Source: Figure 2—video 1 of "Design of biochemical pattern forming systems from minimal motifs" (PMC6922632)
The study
The authors use purified E. coli Min proteins on a glass-supported lipid bilayer, with no cells. MinD is an ATPase that binds the membrane with ATP; MinE binds MinD and stimulates its ATPase. They cut MinE down to a short MinD-binding peptide (residues 13-31), add back single features such as membrane binding or dimerization, and test what each does to the behaviour of the system.

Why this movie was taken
It tests MinE(1-31), which has the MinD-interacting stretch plus the native membrane-targeting sequence (residues 2-12) but not the rest of MinE. 5 µM MinD and 100 nM MinE(1-31) are on a DOPC:DOPG (2:1) bilayer. The signal is most likely MinD doped with Alexa647-labelled MinD, as in the main figure; the caption does not name the dye or explain the colour scale (probably dark purple low, orange-yellow high). Single panel: a stitched tile scan of the whole assay chamber, whose wall is the rounded outline; black is outside. Scale bar 1000 µm. The frame interval is not given.

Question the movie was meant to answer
How is the fluorescence distributed over the membrane of the whole chamber with this MinE fragment, and does it change over time?

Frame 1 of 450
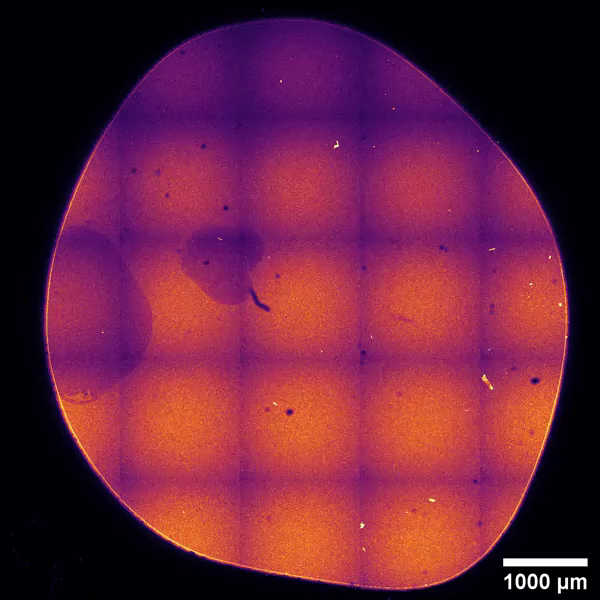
MinD and MinE form a self-organising system driven by ATP. MinD-ATP dimerises, inserts its amphipathic helices into the bilayer and recruits more MinD. MinE binds this membrane-bound MinD and triggers ATP hydrolysis, and MinD falls off, swaps its nucleotide in solution and can rebind. In *E. coli* this cycle makes MinD oscillate from pole to pole, keeping division at midcell, and on flat bilayers full-length MinE gives travelling waves. MinE(1-31) can still bind MinD and the membrane, but lacks the dimerisation domain and the switch between latent and active forms. The experiment asks whether membrane binding added to the minimal peptide is enough for large-scale organisation.

At this moment MinD, presumably the labelled species, covers most of the chamber's membrane, with no wave train. Two millimetre-scale territories, one against the wall and one further in, carry clearly less MinD and end at sharp, smooth borders that cross the shading grid of the tiled scan. They are probably zones where MinE-stimulated detachment is winning, though bilayer patches that bind less MinD would look similar; border movement would separate these. MinD signal also fades gradually toward one end of the chamber, which one frame cannot distinguish from uneven focus. The small dark spots and short streak are probably membrane defects.

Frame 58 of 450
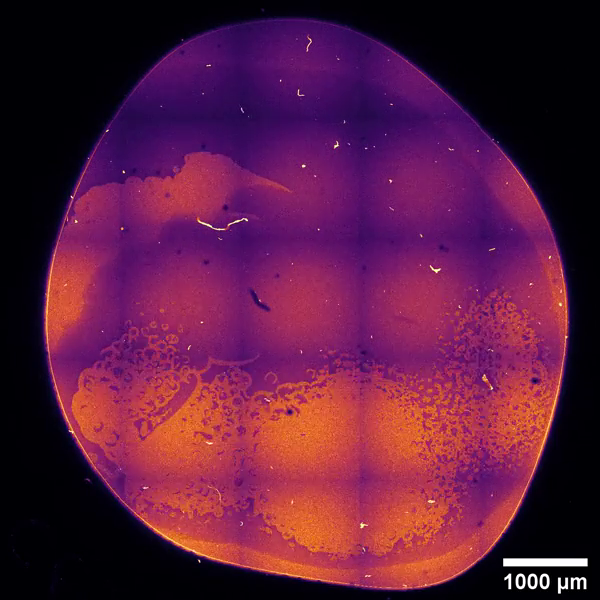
MinD is cycling on and off the membrane, so MinE(1-31) supports large-scale dynamics without MinE's dimerisation domain. The two MinD-poor territories widened behind smooth fronts and merged. Then, about halfway through, a third and larger zone of the lower chamber lost MinD almost at once: its membrane dimmed over millimetres within about two frames, and the depleted share of the chamber rose from about 14% to 27%. The three zones fused and spread to roughly 70%, leaving MinD-rich membrane mainly along the wall. This favours active detachment over the bilayer patches I considered. A wide area probably reached the MinE(1-31) release threshold together, rather than being swept by one edge.

Inside the depleted zones, MinD rebound at small foci that grew into lobed patches, probably through cooperative recruitment. Their centres then lost MinD, leaving rings and bands with advancing outer edges. Where the two main patches met, their bands joined and largely disappeared, as expected if the membrane behind each is refractory. Most recently, many foci arose across the lower chamber and partly fused into broad MinD-rich areas fringed with small rings. MinD accumulation thus starts at scattered points, giving irregular waves rather than a regular train.

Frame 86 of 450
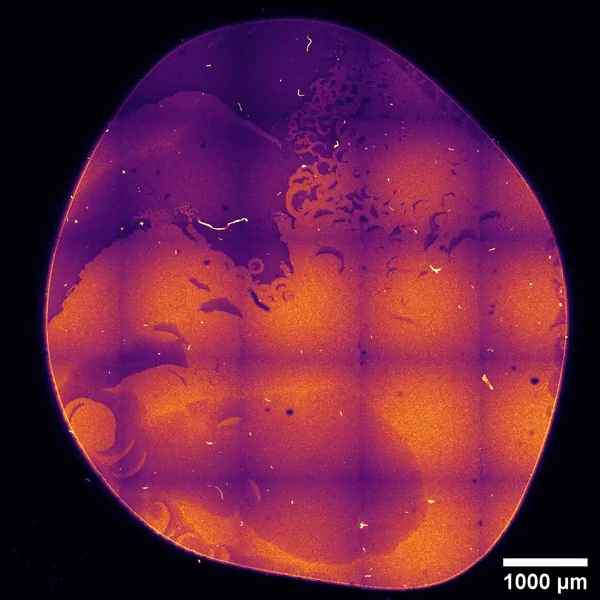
MinD is going through repeated cycles of binding and release. Lower-chamber membrane that had been cleared, then reloaded, is now losing MinD again. First, the scattered foci and rings fused into a nearly continuous MinD-rich sheet, which advanced into the depleted membrane above. New foci kept arising ahead of it, especially along the right flank and toward the top, so the sheet spreads by nucleation as well as by edge growth.

Many ring centres refilled, leaving depleted crescents behind the front, so any refractory state there is short-lived or incomplete. The older upper-left patch faded at its rear while its outer edge still advanced, as expected of a wave with a releasing rear.

Before midway, release began inside the lower sheet, where MinD had first reloaded some 24 frames earlier, and widened to millimetre scale behind a smooth border, leaving a low residue of MinD. Release starting where loading started suggests that binding itself starts the clock. Nested crescents near the left wall suggest a local source of repeated waves. Unseen MinE(1-31) probably builds up on MinD-rich membrane until hydrolysis outpaces recruitment, as MinE does toward the rear of full-length Min waves [PMC3854456].

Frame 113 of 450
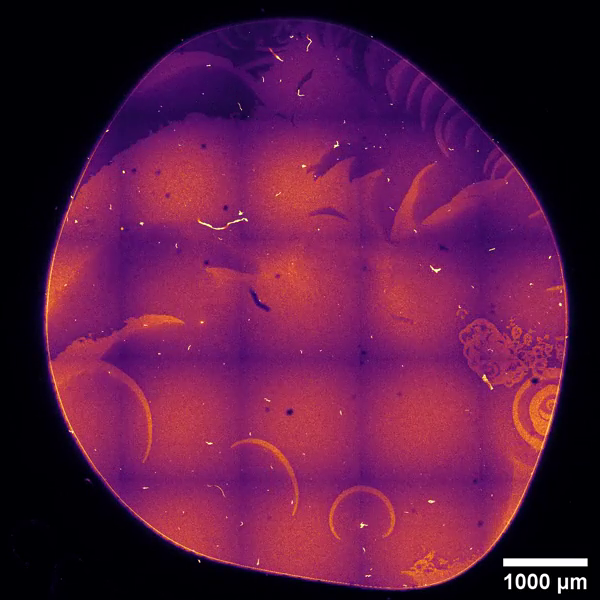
MinD is now organising partly as narrow travelling bands. The MinD-rich sheet kept invading the depleted upper membrane by ragged edge growth and by fusing with new foci and rings. Behind it, release spread from the lower sheet, the left side and a new site on the right flank. These zones met, leaving only a low residue of MinD over most of the lower and middle chamber, about a sixth of its local swing, and shrinking the dense areas to the upper sheet and slivers.

Thin MinD-rich arcs now cross this mostly released membrane. One near the bottom grew from a small ring to about 0.8 mm wide, with similar MinD levels ahead and behind, so each band is probably a brief recruitment pulse ended by MinE(1-31)-stimulated hydrolysis. Nested rings at the right wall show repeated waves, so my early "no regular train" no longer holds everywhere. The stacked crescents at the upper right need not: they grew from separate foci lying side by side in a strip along the wall that released early. Fresh foci on the right flank and at the lower right show scattered nucleation continues alongside them.

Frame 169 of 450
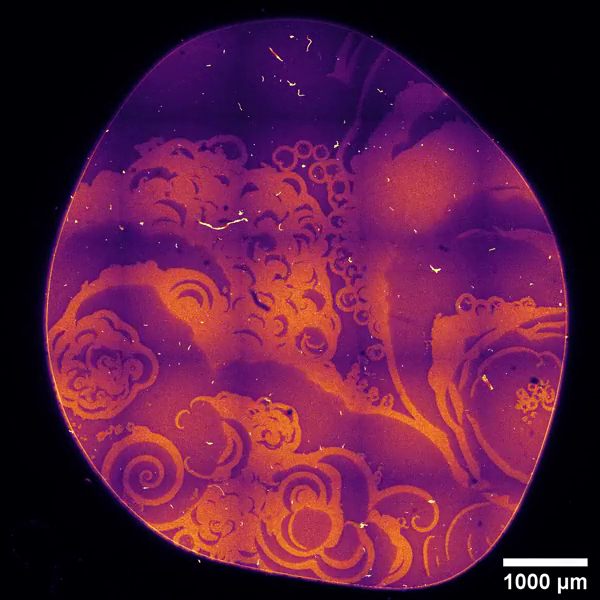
MinD is now behaving like an excitable medium: the free ends of its travelling bands have curled into spirals. One band from the left wall first extended as an open arc, then hooked at its tip and wound into several turns before thickening and losing most of its coil into a MinD-rich band. Another spiral near the lower left persists. A tip can curl back only if membrane behind the band recovers, so MinE(1-31) apparently leaves it refractory only briefly. The two lower arcs joined where they met and became one cusped front that advanced up the chamber.

The upper sheet meanwhile faded broadly. Membrane below it dimmed, then foci appeared almost together over millimetres, quickly became rings and fused into a sheet pitted with depleted crescents. The region probably reached a shared recruitment threshold as inhibition by MinE(1-31) waned. The right-flank cluster likewise fused, spread upward and inward, and released MinD behind. Spirals, nested rings and nucleated sheets coexist, so local history probably selects the pattern.

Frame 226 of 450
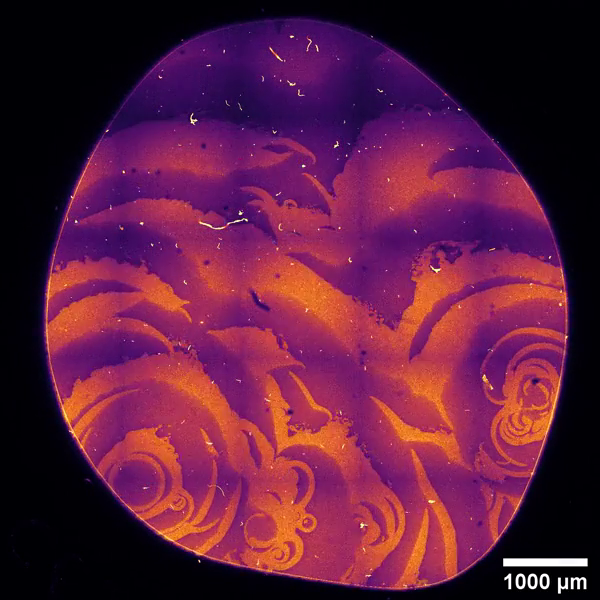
MinD is shifting from scattered nucleation to waves paced by a few centres. The ring-pitted sheet across the upper middle lost its foci and broke into arcs, and broad MinD-rich bands then swept up through that region. They came mainly from the lower left, where the spiral turned into nested rings around a core that kept renewing, and from the right wall, where foci fused, opened into an expanding ring, and then a fresh cluster fired at about the same place. Frequent sources probably reload the membrane before slower spontaneous foci can, though small rings persist at the bottom.

Most bands have ragged leading edges and smoother, fading rears, consistent with patchy cooperative recruitment ahead and MinE(1-31)-driven release behind. Left and right bands met in the middle as V-shaped junctions and dwindled to tapered slivers rather than crossing, as expected if the membrane behind each is refractory. Near the top, MinD advanced as a broad front and then largely cleared, so that membrane also cycles. Its signal is lower, but loaded and released levels are dimmed alike, which points to illumination or focus rather than weak recruitment.

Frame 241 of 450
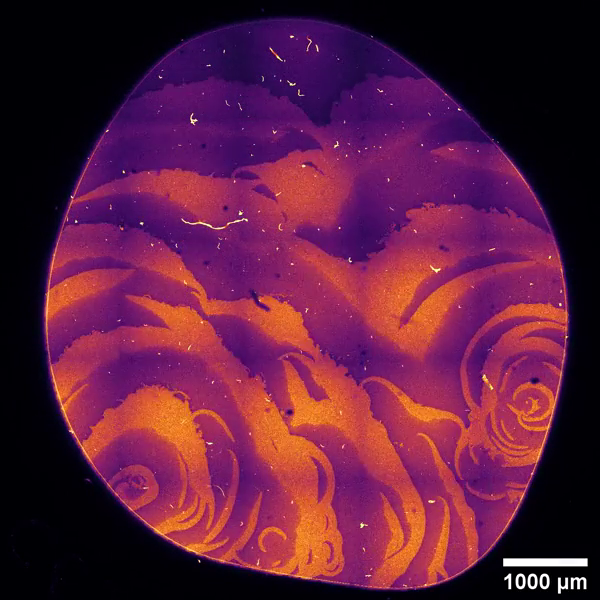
MinD's separate wave segments are joining into longer continuous fronts, while the same centres keep firing. Between the tapered tip of a left-wall band and the neighbouring central patch, small MinD foci appeared first, then merged into a thin bridge that thickened as the joined front moved up and inward. The gap was probably primed membrane, just below the recruitment threshold, that MinD spilling over from both sides tipped over. These fronts travel side by side into recovered membrane, so they fuse rather than extinguish as head-on bands did. Pockets behind them stay depleted, consistent with lingering MinE(1-31) inhibition.

At the lower-left source, MinD cleared from the ring's interior, then a new focus lit up there and grew into a ring. The right-wall centre still sheds nested arcs around a curled core. The bottom cluster of rings largely fused into a MinD-rich band. Near the top, two dim but sharp-edged lobes advanced into depleted membrane, so recruitment still propagates there, with a notch where they meet.

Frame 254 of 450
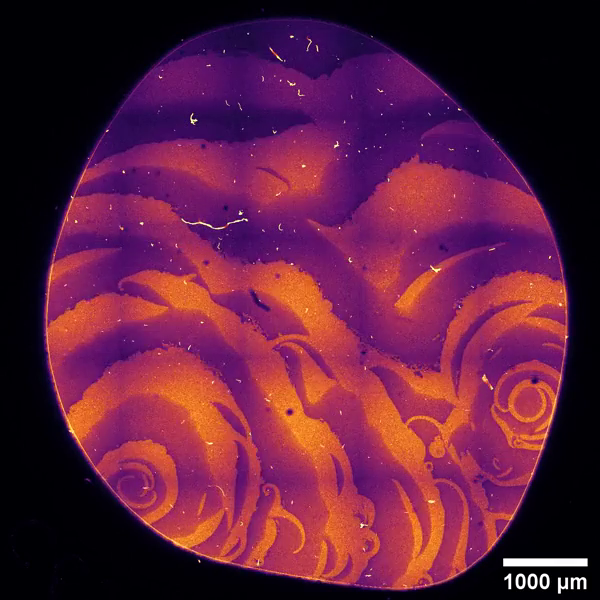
MinD keeps cycling in step with the two wall-side sources, and their cores have changed form. At the right wall, the curled core gave way to a small MinD focus that opened into a closed ring, and MinD has already cleared from the ring's centre. At the lower left the ring gained spiral arms inside a thick, ragged outer front. Spiral and target patterns are therefore probably interchangeable states of one excitable membrane, decided by whether a band closes or breaks.

The bridged front broadened and moved into upper-middle membrane that had just lost most of its remaining MinD. Small foci lit up ahead of its edge and were absorbed, so clearing by MinE(1-31) apparently restores excitability there. Another front joined the outer right-wall arc after specks appeared between them. Near the top, the dim lobes advanced about 0.3-0.45 mm, against roughly 0.4-0.5 mm for the lower-left fronts, and cleared behind. Their notch became shallower, as fusing curved fronts should do. Recruitment thus spreads about as fast near the top as elsewhere despite the lower signal. Small new rings at the lower right show that scattered nucleation persists.

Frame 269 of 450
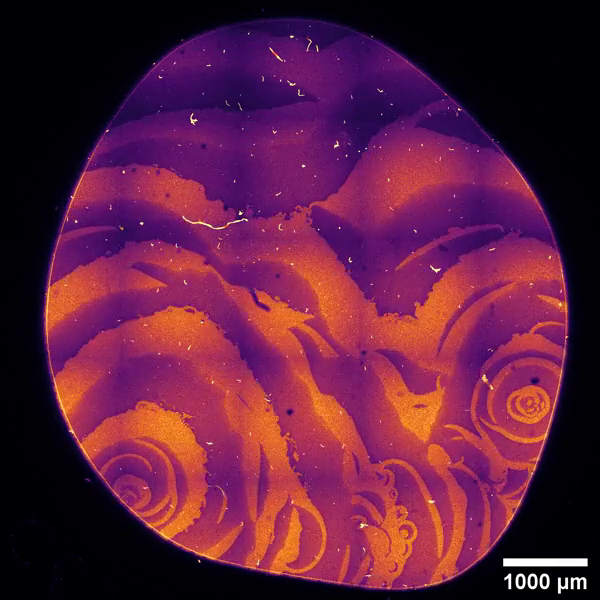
MinD's fronts from the two wall-side sources are linking into one scalloped front across the chamber, while both centres keep reloading. The left-derived front advanced into membrane that had drained to a low MinD level. Small foci and rings lit up in the gap ahead of it and, by the end, nearly bridged it to the upper-right lobe. Lower down, the left and right fronts stayed joined at a V that climbed about 0.7-0.8 mm, faster than the roughly 0.45 mm covered by the lower-left fronts. That is geometry: two oblique fronts closing on a shared pocket move their junction faster than either edge.

At the right wall, foci reappeared in the cleared centre of the closed ring within a few frames and became a new nest of rings, so this core probably recovers from MinE(1-31) inhibition quickly. Ahead of the inner lower-left front, small rings nucleated and were absorbed.

The upper-middle wave looked dimmer as it advanced, but released membrane there is dimmer in the same proportion, so uneven illumination or focus is a likelier reason than weaker recruitment. At the bottom right, a fresh chain of small rings shows that spontaneous nucleation persists.

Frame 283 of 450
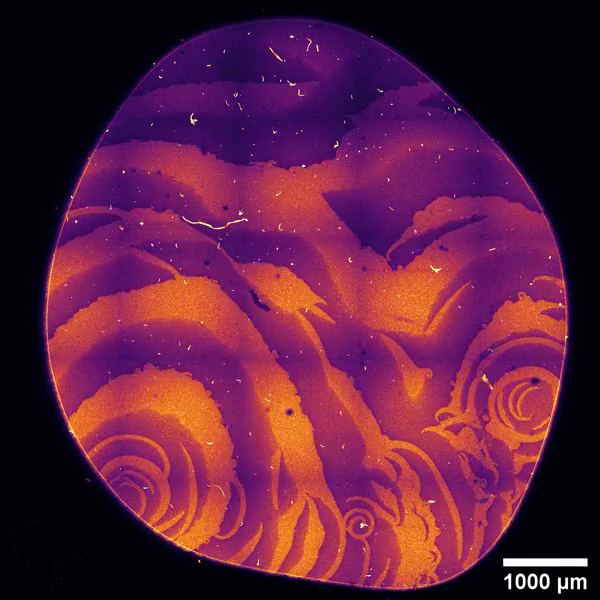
MinD's left- and right-derived fronts have now fused into one wave spanning the chamber, and its central dip is flattening. The dip climbed about 0.6 mm while the left shoulder moved about 0.3 mm, with small foci lighting up ahead and being absorbed. Membrane above had been draining continuously and was near its lowest MinD level when the front reached it, again suggesting that release restores excitability.

The right-wall front likewise absorbed foci and the thin arc ahead of it, leaving a depleted slit, probably still inhibited by MinE(1-31). On the left, an older band shrank to a thin arc whose tip joined the next front, so successive waves can reconnect.

At the bottom, the chain of rings fused into a scalloped MinD-rich band, and a compact new spiral formed beside it around a bright speck, which may pin it. The right-wall core's closed rings gave way to open crescents within a larger ring, supporting interchangeable target and spiral forms. Meanwhile, the central triangular patch dwindled as MinD was released.

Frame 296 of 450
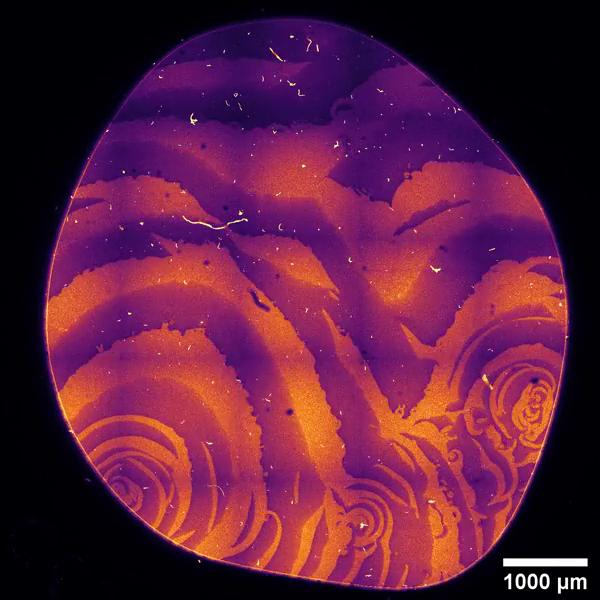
MinD's large fronts are still advancing while the small wave centres beneath them multiply their rings. The spiral around the bright speck in the lower chamber has about doubled in width and gained several turns, so it is now a third local pacemaker, and its arms merge with neighbouring bands. At the right-wall core, small foci appeared among the open crescents and became a tangled nest of rings, again suggesting rapid recovery from MinE(1-31) inhibition.

The chamber-spanning front has nearly straightened: its dip climbed about 0.5 mm, against 0.25 mm at the left shoulder. The inner lower-left front advanced in jumps. Foci lit up just ahead, fused with its edge around small depleted holes, and the holes then filled, as expected of cooperative recruitment on primed membrane. The next front out flowed around the dark scratch, which stayed MinD-free, supporting a bilayer defect.

Right- and left-derived bands met in a dense V-shaped junction. Near the top, a small ring formed beside the dim right lobe, so that membrane can also curl waves.

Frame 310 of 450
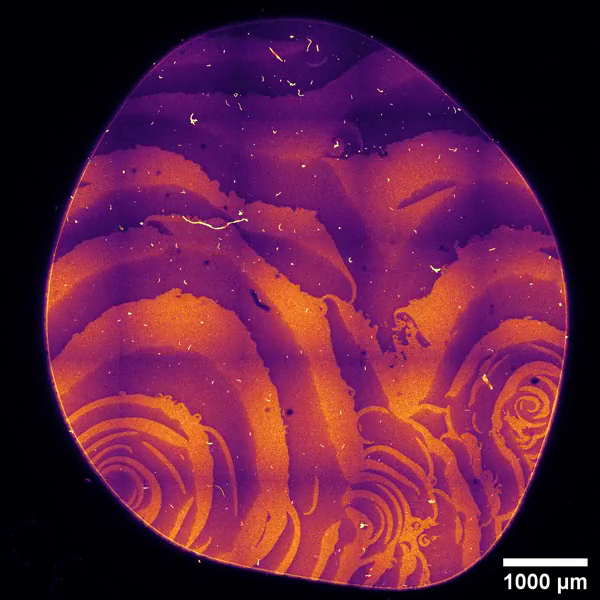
MinD is now loading a whole pocket of membrane almost at once, rather than only at moving edges. The depleted pocket between the left- and right-derived bands first narrowed steadily. Late in the interval, its lower part filled within a few frames over several hundred micrometres, leaving a network of small depleted holes that has begun to close. That abrupt fill suggests near-simultaneous recruitment in membrane recovering together from MinE(1-31) inhibition, rather than one edge sweeping across. Above it, the old triangular MinD-rich patch faded away.

The scratch-bearing left band joined its tapered neighbour through small foci and loops, while the band above drew out a thin curved tail, probably a narrow strip of recruitment along less recovered membrane.

The wave centres also reorganised. The right-wall tangle resolved into a clear spiral, the lower-left core opened into broader rings, and the lower spiral's arms spread as wide arcs still centred near the speck, consistent with pinning. Small curls beside it show waves still breaking or nucleating. Near the top, the chamber-spanning front almost lost its dip.

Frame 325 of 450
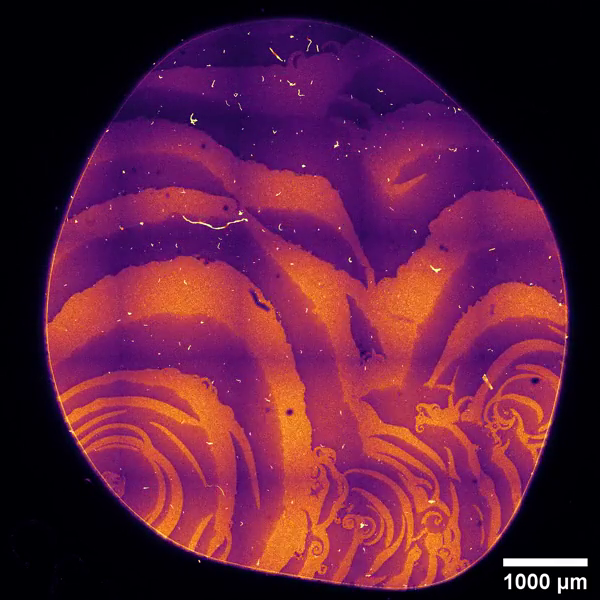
MinD's left- and right-derived bands have joined into one V-shaped front, while wave breakup below makes more small spirals. The filling pocket lost its last depleted holes, and its front met the thin tail of the left-hand band. The depleted strip beside it was then invaded from its lower end through small loops and foci, leaving a short remnant, perhaps the membrane slowest to escape MinE(1-31) inhibition.

Another front closed around the dark scratch without loading it, again supporting a bilayer defect. Near the top, the dim front moved about 0.3-0.45 mm, much like the brighter fronts, so recruitment still propagates there as readily as elsewhere.

The right-wall spiral unwound, and curled bands now turn around a point roughly 0.25-0.3 mm further from the wall, so this core is not firmly pinned. By contrast, the spiral at the bright speck recoiled there. New curls on both sides of it suggest that bands are breaking where neighbouring waves leave uneven recovery.

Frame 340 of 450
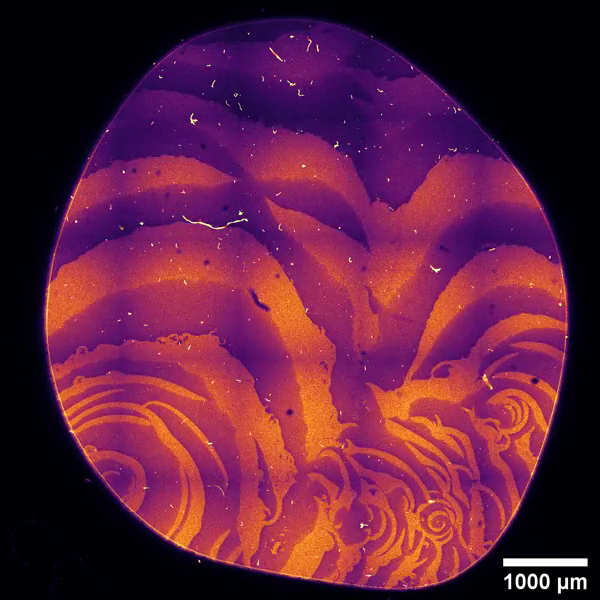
MinD's wave sources are changing places: small spirals wind up where bands broke, while an older core loses its coil. The curl to the right of the bright speck wound into a tight, multi-turn spiral as the coil at the speck opened into arcs around depleted membrane, so the pinning I suggested there is weak at best. The right-wall core rewound, and the tangle beside it fused into a dense patch. At the lower left, a small focus opened into a broad ring.

The V-shaped junction climbed about 0.9 mm, against 0.4 mm for the right shoulder, again as oblique fronts closing a pocket would. Membrane ahead had just released the last of an older MinD patch. Behind, the V's stem cleared, and the thin link to the left-wall band vanished, probably because MinE(1-31)-driven release crosses narrow bands soonest. The depleted remnant shrank to a slit, invaded mainly from below by foci, consistent with late recovery. Scalloped foci preceded the lower-left front.

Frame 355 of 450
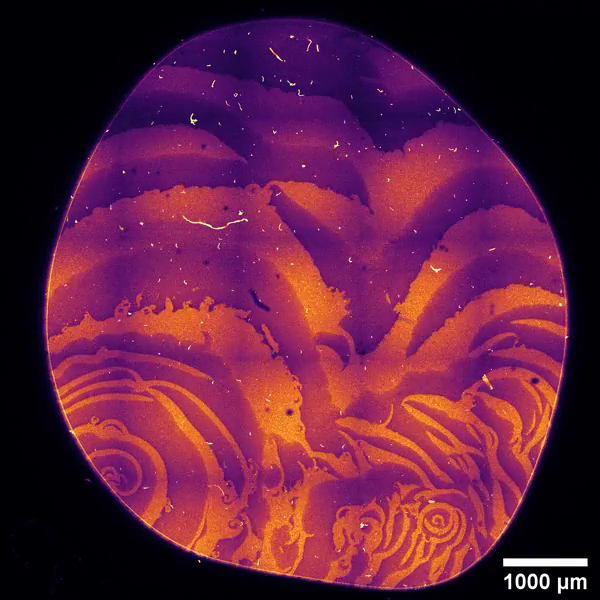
MinD's cycle is repeating across the chamber's middle: as one V-shaped front moves up, the next forms beneath it. The leading V's junction climbed about 0.6 mm against 0.4 mm for its right shoulder, while MinD left the stem behind. The depleted slit I had been following loaded last, and a small MinD-rich triangle persisted there after its surroundings cleared. Last to load, last to release suggests that local loading starts the clock for MinE(1-31)-driven hydrolysis.

Below, the left band met the dense central patch through a ring-marked junction that filled and linked to the right band, enclosing a new depleted pocket. Foci and thin loops lit up inside the left edge, then quickly fused into it, and loops likewise bridged the scratch-bearing band to its tapered neighbour. The inner lower-left front, smooth midway, later sprouted spiky foci, so it still advances in jumps.

At the lower-left core, a thin arc grew and hooked inward at its free tip while a separate cluster of foci and small rings lit up inside it against the wall, so this source renews by nucleation as well as by curling. The right-wall spiral opened into arcs; the lower coil right of the speck persists.

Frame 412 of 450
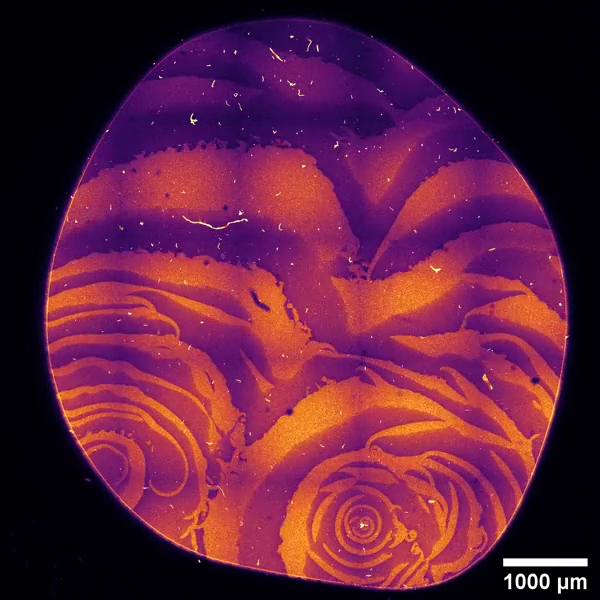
MinD waves in the lower chamber are coming under the control of one dominant source. Rings reappeared at the bright speck and at first shared the area with the coil to its right. They then spread while that coil shrank to a tangle of small curls, leaving a target pattern centred on the speck. I called pinning there weak; this return strengthens the case for a local trigger.

The source's broad outer front swept away the scattered rings on its left, and the right wall now carries stacked arcs without a distinct spiral core. The seam with waves from the lower left also shifted leftward. In other excitable media faster pacemakers capture territory this way, but that is not clear here: MinD returned about every 17 frames around both the speck and the lower-left core, every 19 at the right wall, and fastest, about every 14, around the coil that lost out. Upper membrane reloaded only every 30-50 frames, so many waves die on the way, tapering out between broader bands, probably because they enter membrane that has not recovered.

The lower V-shaped junction climbed about 2.5 mm, fastest early on, while the left front moved about 1.9 mm; further Vs formed beneath it. Small curls beside the seam were absorbed, so broken waves rarely become lasting sources there.

